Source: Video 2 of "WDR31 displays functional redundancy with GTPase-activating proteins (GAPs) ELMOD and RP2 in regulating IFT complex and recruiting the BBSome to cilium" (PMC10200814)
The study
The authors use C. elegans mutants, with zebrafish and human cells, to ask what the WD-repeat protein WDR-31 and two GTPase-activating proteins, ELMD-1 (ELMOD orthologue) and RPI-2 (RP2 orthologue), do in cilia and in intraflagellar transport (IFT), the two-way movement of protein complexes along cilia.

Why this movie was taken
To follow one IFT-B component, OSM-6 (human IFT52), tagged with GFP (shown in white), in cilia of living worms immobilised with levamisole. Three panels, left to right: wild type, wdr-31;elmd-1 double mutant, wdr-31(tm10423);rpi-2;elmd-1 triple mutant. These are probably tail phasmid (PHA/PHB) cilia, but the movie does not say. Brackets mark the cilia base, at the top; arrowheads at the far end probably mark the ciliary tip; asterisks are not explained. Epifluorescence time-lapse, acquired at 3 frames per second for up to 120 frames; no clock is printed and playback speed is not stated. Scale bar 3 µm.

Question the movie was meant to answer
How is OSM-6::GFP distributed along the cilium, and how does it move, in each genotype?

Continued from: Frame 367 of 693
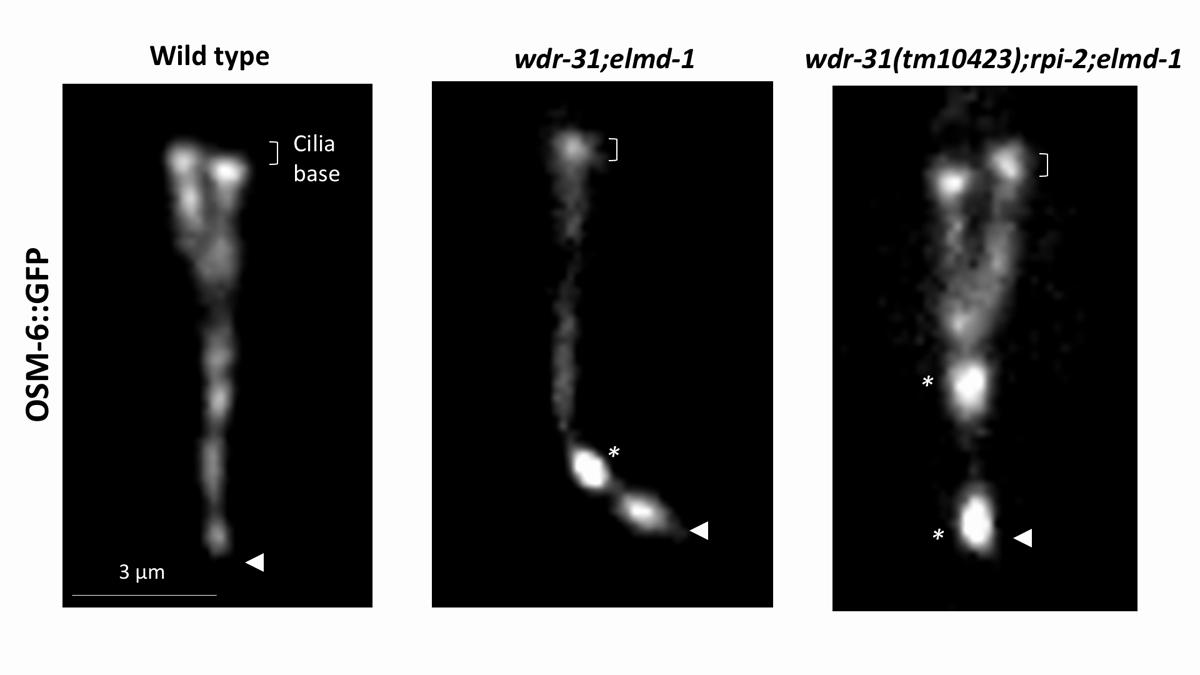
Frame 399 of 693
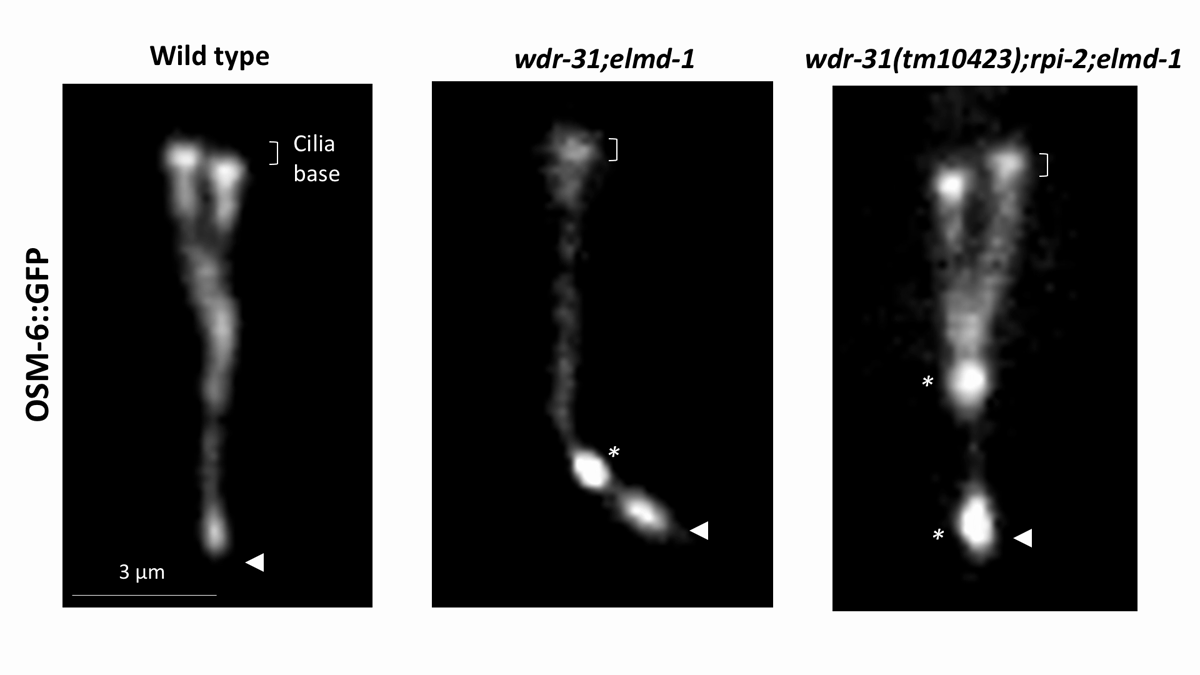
Wild-type cilia deliver another IFT-B batch to the tip while the next follows from the convergence. The distal OSM-6 patch first spreads evenly along the distal shaft, then gathers at the end and brightens as the shaft behind it dims. It covers about 1.4 µm in just under 2 s by even spacing, or about 0.7 µm/s; that is no faster than in mid-shaft, although OSM-3 alone carries trains at 1.2–1.3 µm/s in amphid distal segments (PMC3112216). Behind it, OSM-6 tightens into a compact focus at the convergence, creeps forward, then stretches quickly into the mid-shaft patch, which had barely moved. That late rush is partly merging, so it is not one train's speed. The proximal segments dim just behind it, suggesting that this batch has left.

In wdr-31;elmd-1, OSM-6 spreads out at the base and faint shaft beads smooth into a thread reaching the clump, which does not grow. In the triple mutant, a cluster runs down one arm toward the proximal pool at roughly 0.9 µm/s and fills the convergence, while the tail beyond the pool brightens, then thins. IFT-B still reaches the pools in both mutants, probably with little net gain, so retention need not mean complete blockage.

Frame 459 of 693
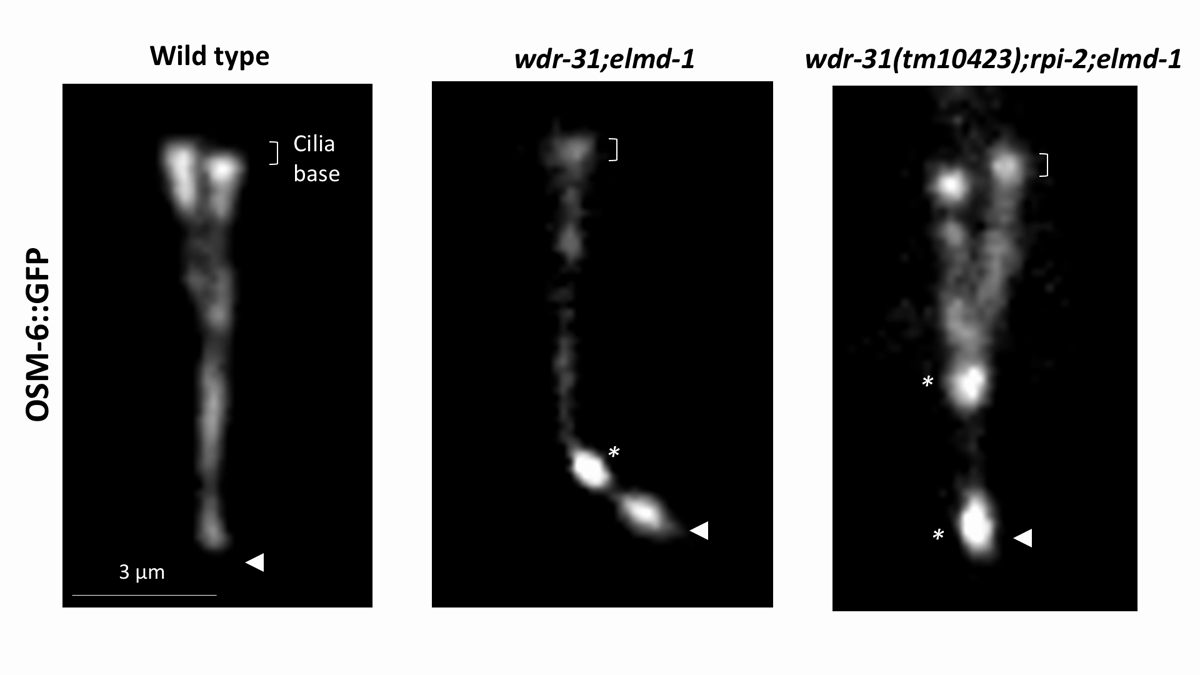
Wild-type cilia bunch IFT-B in mid-shaft, slow it briefly, then release it tipward. The elongated OSM-6 patch contracts into one bright focus with a dim gap behind it. The focus barely moves at first, then stretches, dims and advances about 0.9 µm in just over 1 s by even spacing, close to the expected speed. Its position might mark the kinesin-II to OSM-3 handover, but trains from the two cilia coinciding would look similar. The earlier tip delivery shrinks to a spot that dims only slightly. Behind, a focus separates from one base and spreads into the convergence, while the other cilium's proximal segment brightens: the next supply.

In wdr-31;elmd-1, a distal-shaft patch moves tipward into the clump, and a bead appears almost 2 µm beyond the base, probably an entering cluster, but the clump and tip pool do not change. In the triple mutant, OSM-6 before the proximal pool thins while a packet leaves the pool's far side, moves tipward across the gap toward the distal pool, then fades, and a bead forms near one base. Passage beyond the proximal pool is thus intermittent and outward, without emptying it.

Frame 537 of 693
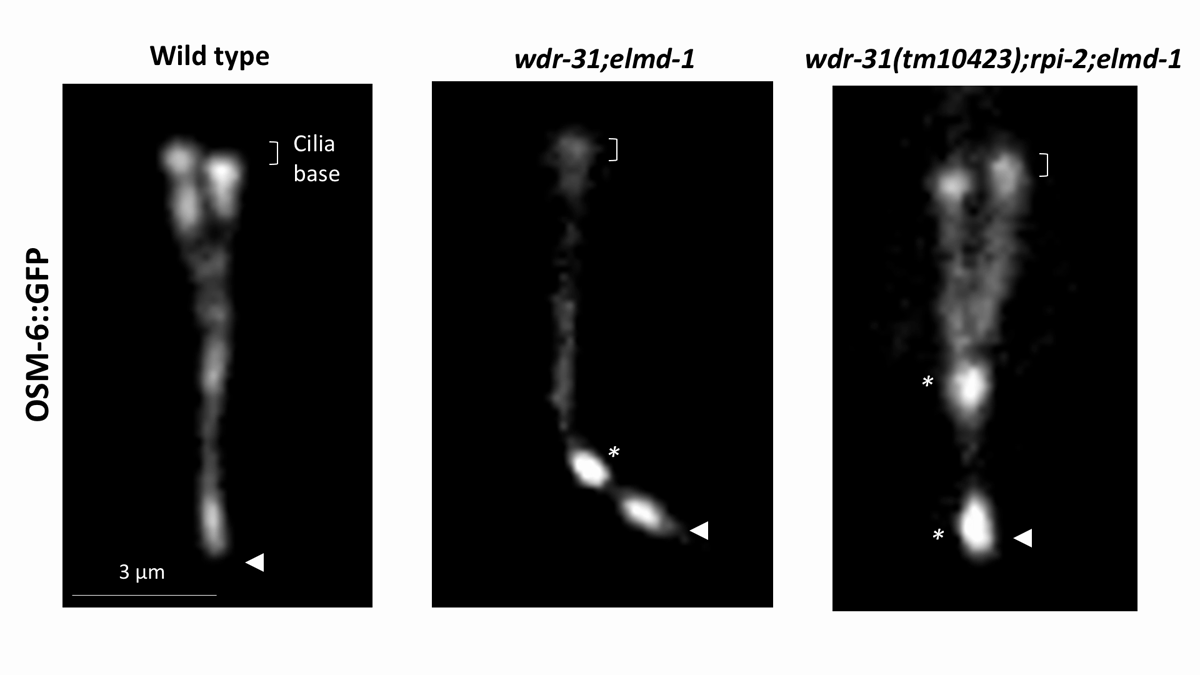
Wild-type cilia carry the released IFT-B batch all the way to the tip. The mid-shaft OSM-6 patch slides outward, spreads along the distal shaft, then gathers at the end: about 2.4 µm in 4.5 s by even spacing. That roughly 0.5 µm/s is an average over a cluster that changed shape and slowed as it reached the tip, so single trains may have run faster. OSM-6 from the convergence follows and bunches again in mid-shaft, which fits a recurrent slow step or overlap between the two cilia. One base dims as a focus separates and lingers about 1 µm beyond it, the same place as earlier departures.

In wdr-31;elmd-1, the entering bead becomes a traceable outbound cluster. It lengthens, speeds up along the shaft and covers about 2.5 µm at an average of roughly 0.7 µm/s, its rear edge reaching nearly 0.9 µm/s. It then sits just short of the clump before a thin thread reconnects them. In the triple mutant, the bead near one base spreads into its arm, and a short tail again extends beyond the proximal pool. Supply thus continues in both, yet every pool persists, while wild type recycles its deliveries.

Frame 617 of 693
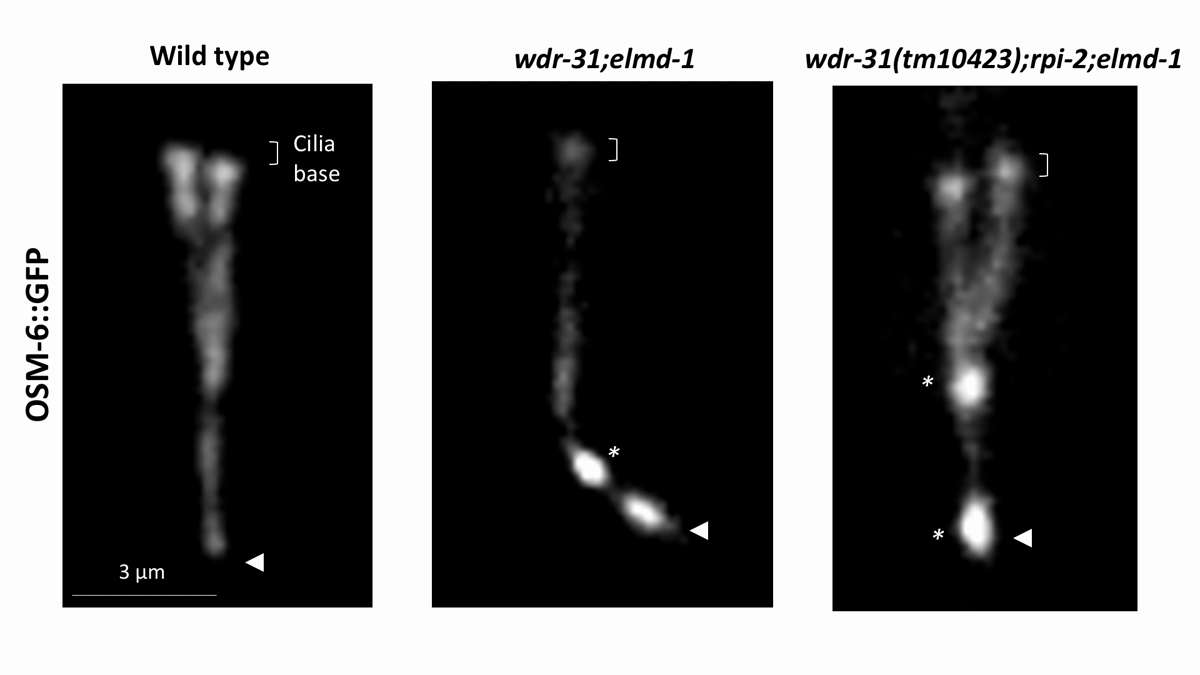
Wild-type cilia clear one IFT-B delivery while carrying a held-up departure into mid-shaft. The OSM-6 focus that had lingered beyond one base spreads, regroups at the convergence and then merges with the mid-shaft patch. Before merging it covers about 1.4 µm in 3 s by even spacing, or roughly 0.45 µm/s, which is plausible if slower kinesin-II still sets the pace there. The tip deposit meanwhile shrinks to a small spot. Mid-shaft OSM-6 first edges forward, leaving the distal shaft dim, then part of it spreads outward while the rest ends abruptly near the earlier hold-up position. This recurrence suggests a fixed structural boundary, perhaps the end of the middle segment, or the region where the two cilia overlap; without faster movement beyond it, it is weak evidence for handover to OSM-3. New OSM-6 builds beyond one base.

In wdr-31;elmd-1, the shaft patch again separates from and reconnects faintly to an unchanged clump, and another short cluster moves outward along the shaft. In the triple mutant, OSM-6 thins in one arm and a faint thread extends between the pools. Both pools persist, so IFT-B remains retained despite continuing supply.

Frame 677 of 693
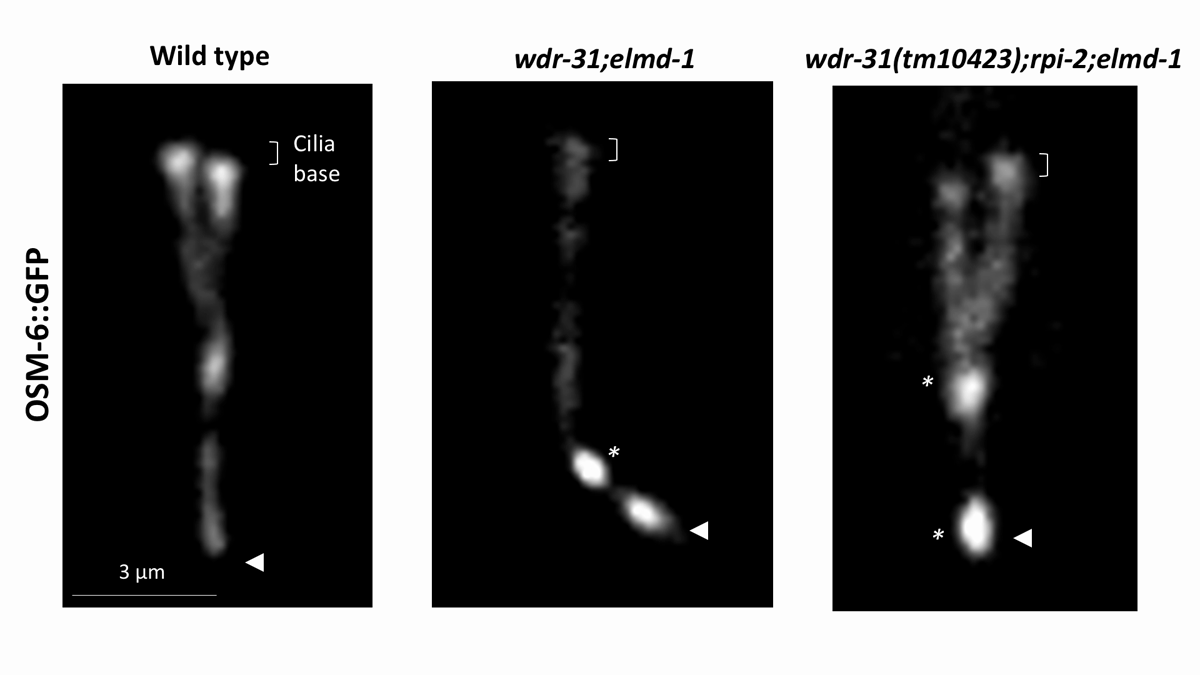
Wild-type cilia send two IFT-B batches outward in succession. OSM-6 condenses into a compact focus just beyond the convergence, then runs about 1.3 µm tipward in just over 2 s by even spacing, near 0.6 µm/s, while the older mid-shaft cluster ahead stretches and empties into the distal shaft. The focus regroups behind a dim gap, again ending near the earlier hold-up position. That may mark the end of the middle segment, but overlap of the two cilia remains possible. Behind it, one proximal segment thins as faint OSM-6 spreads into the convergence, while the other base stays loaded.

In wdr-31;elmd-1, the shaft patch thins and OSM-6 extends beyond the base with a small bead ahead, but the clump and tip pool do not change. In the triple mutant, one base dims as a bead leaves it and creeps out along the arm, and the tail beyond the proximal pool lengthens without clearly bridging the gap. That pool stretches and dims slightly; bleaching probably accounts for much of this, and some OSM-6 may leave with the tail. The distal pool holds steady. IFT-B still enters both mutants, but neither clears its pools as wild type does.

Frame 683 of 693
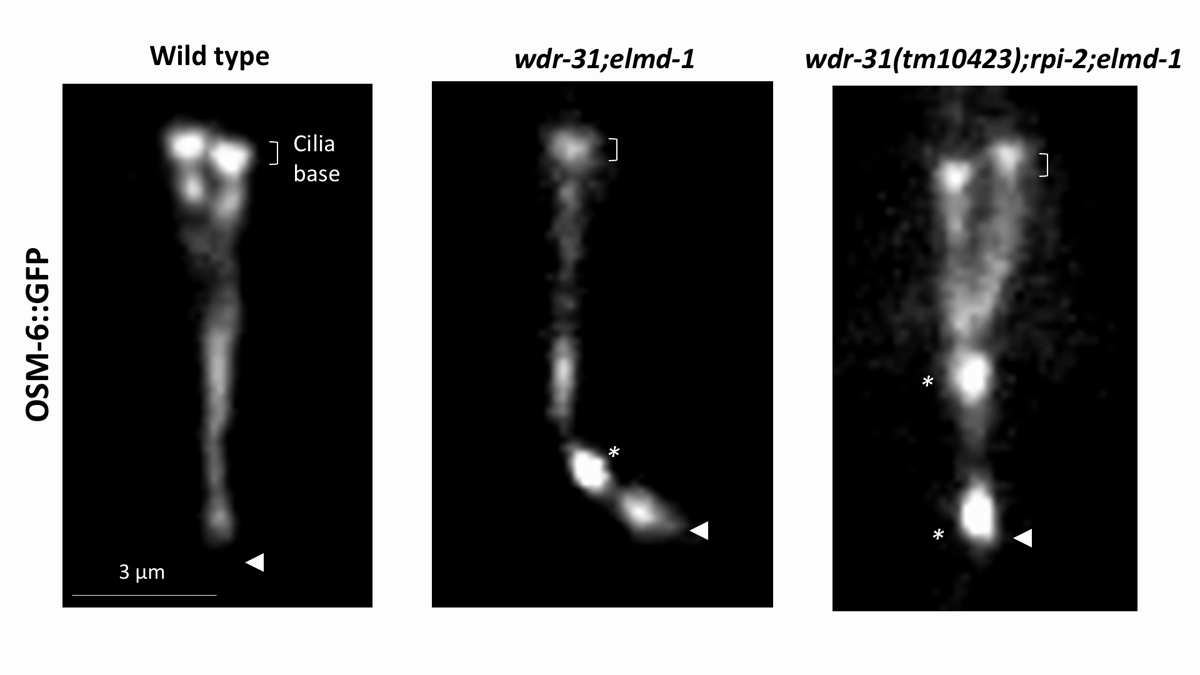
The abrupt change here is not IFT: the recording has restarted. All three panels return in the same step to the picture shown at frame 77. Bases and shafts brighten, background rises in the triple mutant, and both wild-type and triple-mutant cilia shift as a whole by roughly 0.3 µm toward the base end. This is therefore neither sudden loading nor, in the filled wild-type shaft, a fast train.

The step compares the end of the recording with its beginning. The pools of both mutants keep nearly the same spacing, so IFT-B retention lasted throughout: 101 exposures, or about 34 s at 3 per second. Over that time the visible base signal fell by nearly half in wild type and by more than half in both mutants, probably mostly from bleaching, which also makes the late dimming of the triple mutant's proximal pool weak evidence for loss of OSM-6. The apparently smaller loss from the pools cannot be read as turnover, because their centres are saturated.

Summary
Worm sensory cilia move IFT-B from base to tip and back; in general kinesin-II and OSM-3 drive the outward leg and dynein-2 the return. One sequence of 101 exposures spans frames 77 to 682 and restarts at 683: about 34 s at 3 exposures per second, or 18 movie frames per second.

Wild-type cilia kept large OSM-6 pools at both bases and sent out repeated clusters. Deliveries reached the tip around frames 149, 235, 297, 401 and 537 and then faded, leaving only a small spot. Outward speed was about 0.5 µm/s just beyond the bases and about 0.65–0.7 µm/s from there to the tip.

In wdr-31;elmd-1, OSM-6 clusters also ran outward along the shaft, but the asterisked clump and the pool near the tip persisted. In the triple mutant, OSM-6 moved down both arms and small packets repeatedly crossed tipward from the proximal to the distal pool, yet both pools persisted. Bases dimmed by the end, probably through bleaching.

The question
The movie answers distribution fairly clearly and outward movement reasonably well. Wild-type OSM-6 is concentrated at the bases and spread along the shaft, without a lasting tip deposit (frames 77, 173). Both mutants hold OSM-6 in abnormal pools within the cilium and near its distal end throughout (frames 77, 173, 289, 537).

Net movement is tipward in all three genotypes (wild type 85–219 and 363–520; wdr-31;elmd-1 461–521; triple-mutant gap 279–297 and 433–457). So these pools form although outward transport continues. No return stream rose above chance in any genotype, including wild type, so failed retrograde transport is an inference. Pool centres are saturated, so their gain or loss is unknown. One example per genotype cannot show penetrance or separate each gene's role.

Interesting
1. The two pools in the triple mutant may be the tips of two cilia of unequal length, the packets between them being trains in the longer one. But the IFT-74 movie of the same genotype shows a pool within one arm before convergence, so pools can also form along a single cilium. Labelling PHA or PHB singly, or serial electron microscopy, would decide. The unequal-length idea is weaker for wdr-31;elmd-1, where only one base is resolved.

2. IFT-B is slow over the first 1–1.5 µm in every genotype (about 0.3–0.55 µm/s). This fits slow kinesin-II passage through the transition zone (PMC11043347), and I am fairly confident of the slow step. The wild-type mid-shaft bunching is less certain: speed hardly changes there, so a structural boundary or overlapping cilia may explain it better than motor handover. Transition-zone and OSM-3 markers would help.

3. Farther out, the mutants look faster than wild type: about 1.0 µm/s in the wdr-31;elmd-1 mid-shaft and 0.75–0.9 µm/s in the distal arms of the triple mutant, against 0.65. That approaches OSM-3 alone, about 1.2 µm/s in kinesin-II mutants (PMC3112216), so kinesin-II may leave trains early. Confidence is low: there is one worm each, the scale bar is in one panel only, and all panels are assumed to share a frame rate. Kymographs of KAP-1 and OSM-3 would test it.

